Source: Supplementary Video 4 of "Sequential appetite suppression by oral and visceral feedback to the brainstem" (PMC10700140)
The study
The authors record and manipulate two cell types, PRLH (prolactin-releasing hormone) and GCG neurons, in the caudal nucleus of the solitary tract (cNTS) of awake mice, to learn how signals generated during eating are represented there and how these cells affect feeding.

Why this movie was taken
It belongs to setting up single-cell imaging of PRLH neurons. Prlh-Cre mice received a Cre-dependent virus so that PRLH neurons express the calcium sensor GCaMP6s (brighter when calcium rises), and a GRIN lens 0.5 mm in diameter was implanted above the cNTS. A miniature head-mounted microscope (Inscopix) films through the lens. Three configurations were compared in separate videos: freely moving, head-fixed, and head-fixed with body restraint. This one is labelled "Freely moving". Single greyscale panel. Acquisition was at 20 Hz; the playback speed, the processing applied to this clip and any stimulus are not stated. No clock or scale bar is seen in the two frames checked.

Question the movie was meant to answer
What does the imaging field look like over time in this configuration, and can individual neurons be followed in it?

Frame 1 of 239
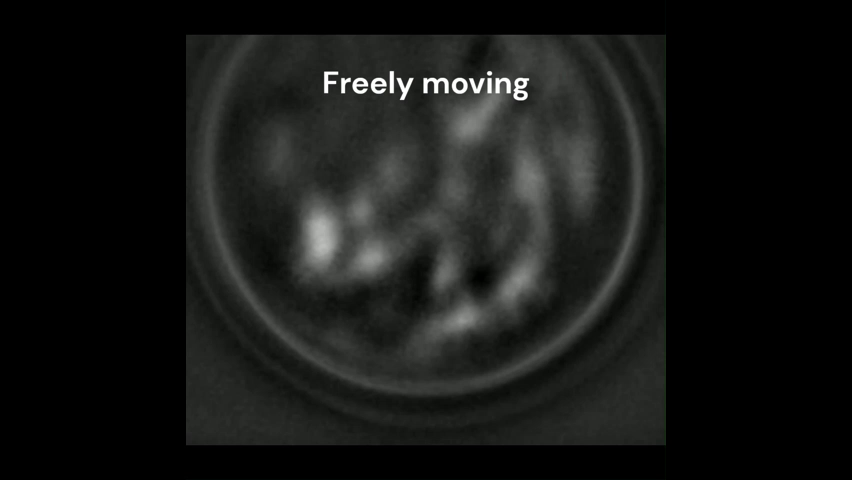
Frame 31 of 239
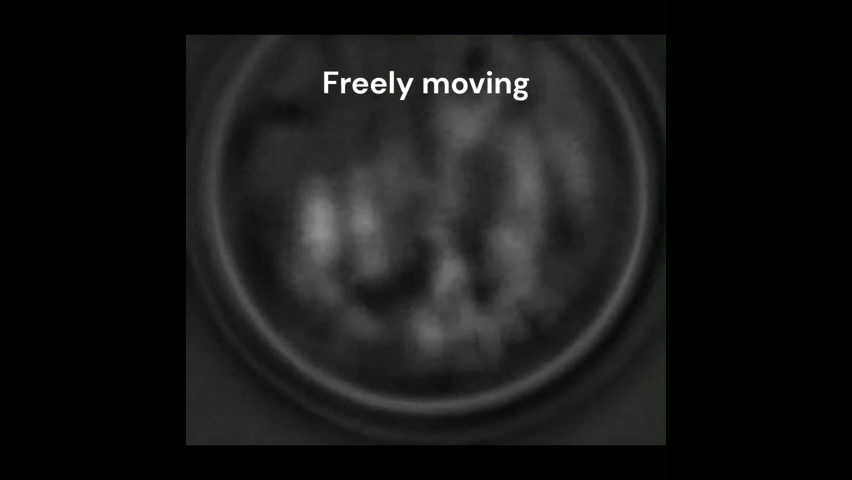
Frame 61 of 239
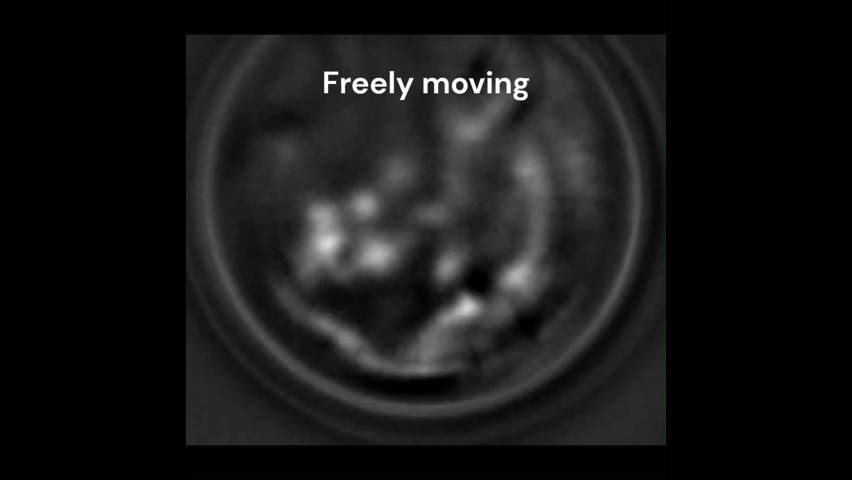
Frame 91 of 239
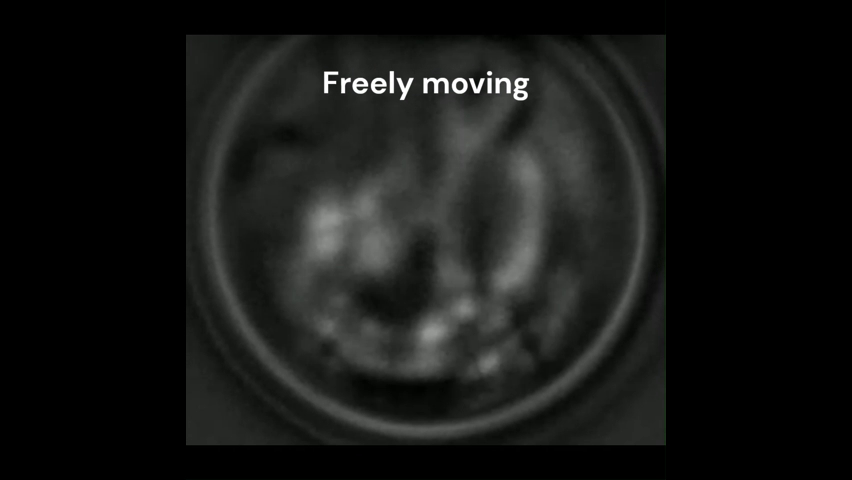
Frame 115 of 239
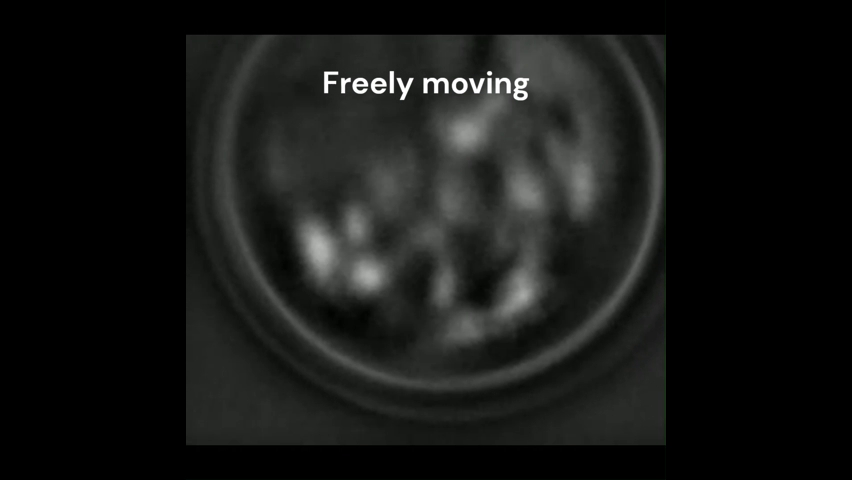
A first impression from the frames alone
Brainstem under a skull-fixed lens moves by up to a fifth or more of the lens width, so the body may move this tissue independently of the skull. Seen: the GCaMP6s-positive layout repeatedly shifts tens of µm, and over 100 µm at the largest jump (228 to 233) if the ring is the 0.5 mm lens, while the rim stays sharp. This is much larger than one cell body. Established: GRIN lens imaging in forebrain usually shows far smaller motion, and the medulla continues into a mobile spinal cord. Inference: neck, trunk or spinal traction moves the medulla relative to the skull, so head fixation alone should not stabilise it. The rim also moves in view while the tissue stays nearly centred, so the clip was probably already aligned. What looks like motion on screen then understates the true motion.

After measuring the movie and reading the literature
Body movement shifts brainstem beneath implanted lens
In one clip of a freely moving mouse the brainstem shifts by about 110-120 micrometres beneath an implanted lens, and in one clip with head and body both restrained it hardly moves, as the authors themselves report.

What drives this motion cannot be tested from these files: there is no posture, EMG or raw video, and each condition has one clip. With that said, the displacement itself is real.

The caudal brainstem is awkward to image because it continues into a spinal cord that moves with the body. In the freely moving clip, 79 distinct images of one field, the lens rim keeps its size and contrast while the PRLH layout shifts beneath it. The largest direct match at NCC >0.7 gives 112 µm, 22% of a 0.5 mm lens; a stricter threshold gives 86 µm, 17%. One bright cluster followed separately moved about 118 µm between frames 107 and 125. The named jump from 228 to 233 is about 125 µm but had to be chained, as is the soft total span of about 200 µm. Imposed shifts were recovered in 6 of 6 synthetic cases.

The companion movies broadly give the expected ordering. Vertical range falls from about 200 µm free, to 21 µm head-fixed, to 3 µm with the body also held, and median step from 15 to 1.6 to 0.7 µm. Horizontal range does not fall with head fixation alone (56 and 54 µm), because of one late excursion, and falls to 2 µm only with restraint. This fits the idea that holding the trunk removes what head fixation leaves.

The clips were aligned beforehand: Methods say so, and the rim mirrors the tissue in the restrained and head-fixed clips. In the free clip, however, tissue still wanders by about 199 µm on screen, so the reader's 'nearly centred' is wrong there. Rim position piles up at two ends in 21 of 79 images, hinting at a registration limit, but the largest residuals occur with the rim mid-range, so a limit alone does not explain them.

None of the biology is new. The supplement describes severe brainstem motion, incomplete rescue by head fixation, correlation with lower-body movement and elimination by torso restraint; Fig. 3e plots it. An earlier NTS study found that brain motion prevented awake imaging. What remains is a size in micrometres for one clip.

The interpretation is partly supported. Body-driven displacement relative to the lens is consistent with these clips and stated by the authors. Neck or spinal traction is untested, and abdominal or venous pressure would also change in a restraint tube. Microscope tilt is unlikely given the constant rim.

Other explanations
1. Microscope or baseplate slack: a lateral slip moves rim and tissue together. Tilt or axial slack could give parallax, but rim radius and contrast are stable. About 6% as main cause; restraint would also reduce jolting, so a small share is not excluded.
2. Calcium activity mimicking motion: whole layout shifts, a cluster is followed, pairs agree with 0.9 µm median residual. About 2%.
3. Processing artefact: rigid registration cannot change tissue-to-rim distance; a rim of constant radius argues against non-rigid warping. About 3%. It does explain rim motion on screen.
4. Axial motion or tilt of tissue: defocused frames 151, 179, 233 and new lower features. Probably coexists, and inflates the 200 µm value.
5. Lens or skull mount flexing: cemented, not measured. About 4%.

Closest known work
Nearest: PMC10700140 (source, opened): same motion, same remedy, same link to body movement; reports registration pixels instead of rim-relative micrometres.
PMC9452305 (opened): brain motion precluded awake NTS imaging, negligible under anaesthesia with a cranial window, movie of both states; no body-restraint comparison found.
PMC9374761 (opened): corrects lateral motion of medulla relative to a GRIN lens; no size or cause in passages read.
PMC10245895 (opened): large rostrocaudal and non-rigid spinal cord motion in awake mice; not under a skull-fixed lens.
PMC6625980 (opened): vertebral mount plus cylinder reduce DRG motion.
A report tying mouse brain motion to abdominal contraction is recalled from memory only; searches did not retrieve it.
Left as new: only a size in micrometres for one clip, and a possible caveat about the registration.

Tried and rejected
Early rim fits of the head-fixed clip failed; the fixed-radius fit of a check is used, and radius stability is quoted only for the free clip. A check radius fits varied more head-fixed (SD 1.2 px) but were mis-centred. One script timed out. Landmark range of 170 µm and its 0.87 correlation with the global track are rejected, as the tracker is lost after about frame 151. 'Tissue stays nearly centred' is rejected for the free clip. Rim movement as microscope slip is rejected as main cause because it mirrors tissue-to-rim position. Registration limit as the whole account of residual motion is rejected. Neck mechanism: not testable.

